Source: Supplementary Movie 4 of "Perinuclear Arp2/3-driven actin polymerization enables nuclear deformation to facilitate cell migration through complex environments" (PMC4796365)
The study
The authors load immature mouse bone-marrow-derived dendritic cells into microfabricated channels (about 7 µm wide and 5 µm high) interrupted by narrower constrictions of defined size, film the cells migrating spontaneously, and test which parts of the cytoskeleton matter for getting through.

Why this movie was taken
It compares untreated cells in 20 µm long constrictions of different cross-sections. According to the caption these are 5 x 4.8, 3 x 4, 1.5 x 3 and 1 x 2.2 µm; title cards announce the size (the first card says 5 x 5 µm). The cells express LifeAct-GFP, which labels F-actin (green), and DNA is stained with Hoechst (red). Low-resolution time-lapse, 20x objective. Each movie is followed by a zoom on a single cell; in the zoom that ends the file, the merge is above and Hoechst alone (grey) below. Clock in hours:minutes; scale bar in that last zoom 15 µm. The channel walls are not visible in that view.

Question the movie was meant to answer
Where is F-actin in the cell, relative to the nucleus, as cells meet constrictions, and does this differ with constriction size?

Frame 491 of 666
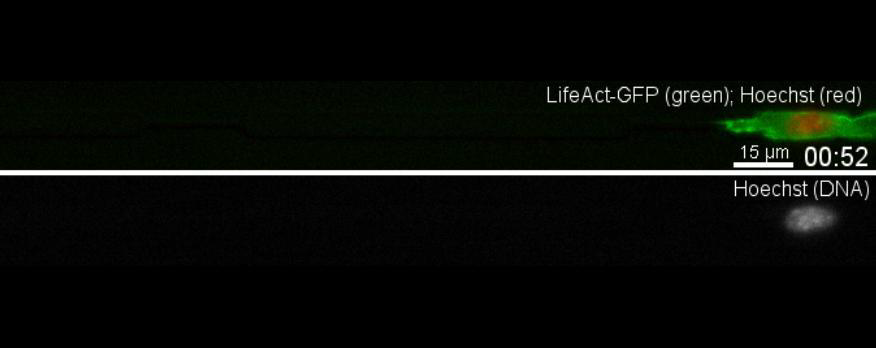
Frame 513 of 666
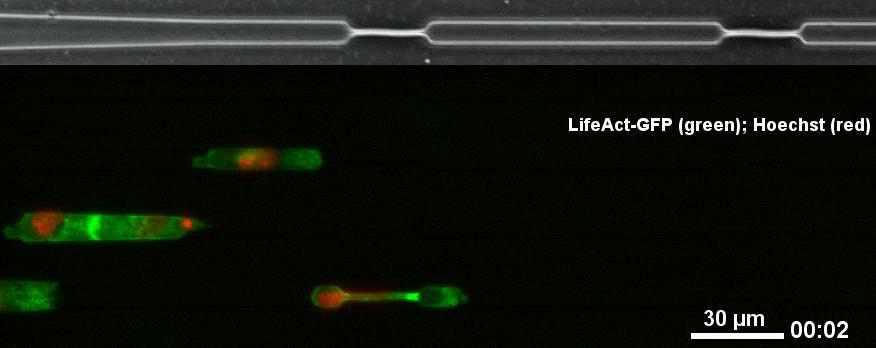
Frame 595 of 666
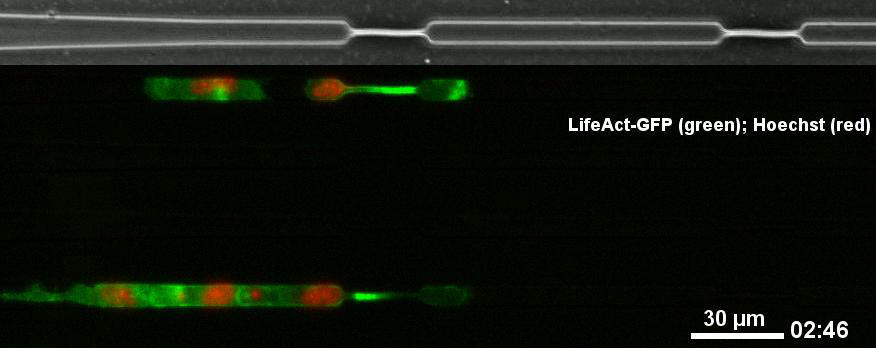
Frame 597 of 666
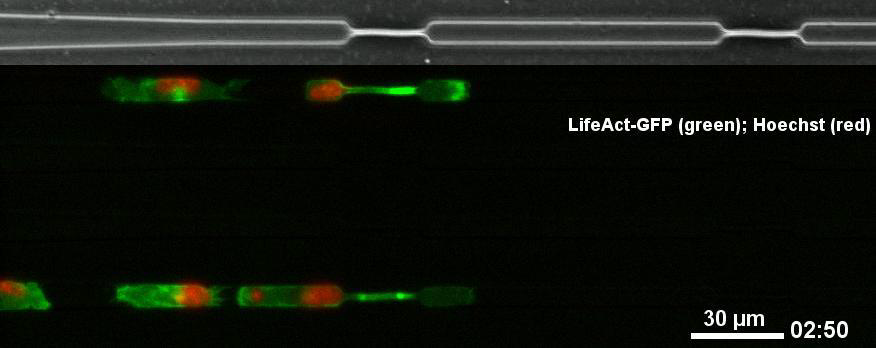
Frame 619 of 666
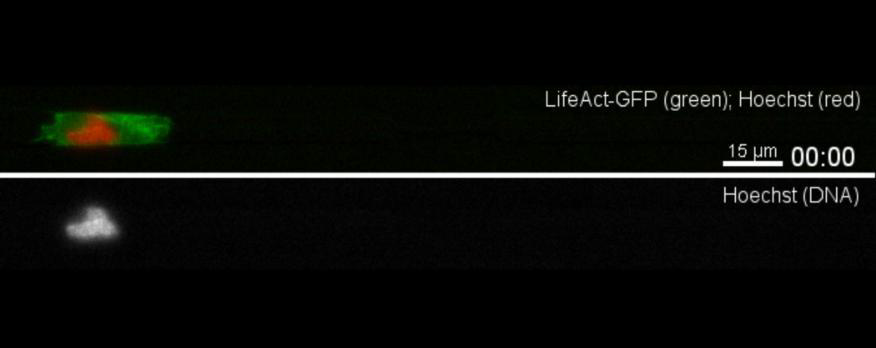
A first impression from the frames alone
Gap F-actin appears as discrete segments that seem to start on the nuclear side and extend or move toward the exit. At 00:10 a short bright LifeAct stretch sits against the nucleus at the entrance while the rest of the gap is dim. In the lower lane the gap is dim at 02:38, holds a sharp bright segment near the entrance at 02:46, and a longer, beaded segment nearer the exit at 02:50, while the nucleus stays put. At 1.5 x 3 µm actin beside the nuclear lobe at 03:14 later reaches the exit end. Identical gaps can hold dim or bright actin, so geometry alone does not set it. An excitable or travelling actin wave is an inference; segments could also disassemble and re-form independently. It would change the picture from a static perinuclear collar to a pulsing actin pool.

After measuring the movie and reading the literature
Gap actin often grows forward from nuclear side
In 6 of 10 measured episodes in one movie, with the nucleus stalled before a narrow gap, a bright stretch of actin began short at the nuclear end and lengthened towards the exit, but in other episodes it stood still, began elsewhere or shrank back.

A dendritic cell in a very narrow gap pushes a thin arm through while its nucleus stalls behind. The first reader saw discrete bright actin stretches that seem to start near the nucleus and move to the exit.

The limits come first. Nothing here can separate moving actin from new assembly: there is no volume marker, no photobleaching, and frames are 4 min apart. Counting every gap-filled run without further selection gave entrance starts in 12 of 22, and no significant direction when chromatin was nearly absent from the gap (edge out 30, back 20, flat 11; p=0.20). No other movie was shown to repeat the advance: the two cells measured elsewhere had standing actin, and a DMSO measurement failed.

Runs where an arm or cell front is just entering or leaving mix its bright tip into the count. Excluding them, a choice made after the first test, left 10 runs. In 6 of 10 a short segment begins at the nuclear end and lengthens for 2-6 steps by 12.6-20.7 µm. Steps were 29 out and 11 back, and outward streaks exceed time-shuffled ones (0 of 5000), while backward streaks do not. Two of the six later retreat.

The clearest cases are two 1.5 x 3 µm cells advancing from 4.4 to 25.6 µm in 20 min. The reader's lower-lane example also holds: 02:42 shows the start at the nucleus, then 3.0, 8.9, 19.3 µm with the nucleus still, mainly by lengthening. One lane-1 segment stands about 24 min. Speed, standing and reversal fit a regular travelling wave poorly. I favour assembly beside the nucleus with extension and carriage of the network (about 55%, inferred).

The source already reports actin in the gap before nuclear entry (Fig. 4b,c), rises at each trial (Supp. Fig. 8C) and constriction averages rising before entry at 1.5 µm (Supp. Fig. 6G). Its picture was therefore never a static collar, but its averages drop position along the gap and I found no edge plotted. The nearest independent paper I opened, PMC12307229, places a central actin pool ahead of the nucleus in similar constrictions. What is left is the kinetics in one movie, plus 1 cell whose gap filled ahead of a withdrawn nucleus that later passed. Its nuclear tip had entered first, so this only qualifies the authors' 0 of 88. Myosin IIA-GFP shows no similar segment. Fast imaging with a volume marker and photobleaching would decide.

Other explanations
1. Self-propagating or excitable actin wave, about 12%. For: directed advance, moving rear edge, a second segment after the first in 1 episode (1.5 µm lane 1, 409-421). Against: speeds 0.5 to 2.6 µm/min or more, a ~24 min standing segment, 2 of 6 advancing runs later reverse. Periodicity was not tested.

2. Carriage of a fixed plug with the cell, about 15%. For: edge shifts with nuclear position; Movie 3 pool stands and then leaves with nuclear exit. Against: the segment lengthens with its rear edge still at the nucleus (lane 4, 593-597).

3. Disassembly and re-formation at unrelated sites, about 13%. For: unrestricted census not directional, exit or middle starts in 10 of 22, irregular lane 1 567-577. Against: ordered streaks in the restricted census.

4. Thickness or display artefact, about 5%. Against: bright and dim parts share a gap of constant section and differ several-fold; Myosin IIA-GFP shows no such segment, but it is not a volume marker. A few peaks near 240 are close to saturation.

Perinuclear actin following chromatin explains a separate group: with Hoechst in the gap the edge moves out 22, back 9 (p=0.03).

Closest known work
Nearest, opened: PMC4796365 (the source): same cells and gaps, actin ahead of the nucleus in non-passing cells, rises at each trial. New relative to it: position of the segment edge over time.
Nearest independent, opened: PMC12307229 (Nat Immunol 2025): LifeAct dendritic cells in 2.5, 1.7 and 1.2 µm constrictions have an intense actin pool in front of the nucleus, stronger in narrower gaps; actin is redistributed between central pool and leading edge under agarose. Differs: no segment lengthening along a constriction in the passages read.
Not opened, abstract openings only: PMC12889812 (zebrafish neutrophils, confinement-induced central actin); PMC5372798 (neuronal actin waves from soma to tip); PMC3206032 (ventral F-actin waves).

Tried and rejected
Repeated or spliced frames: none inside clips. First fixed-row profiles were off-centre in two lanes, replaced by per-frame rows. Unrestricted direction test: not significant. Restricted test: significant, but the filter was chosen afterwards. Chromatin as cause: rejected for 1 x 2.2 lane 2, kept for several 1.5 µm runs. Repeat at 10 s sampling: standing pool. PLL-PEG kymographs too coarse. DMSO Movie 9 measurement failed; latrunculin cell standing. One script failed on syntax.

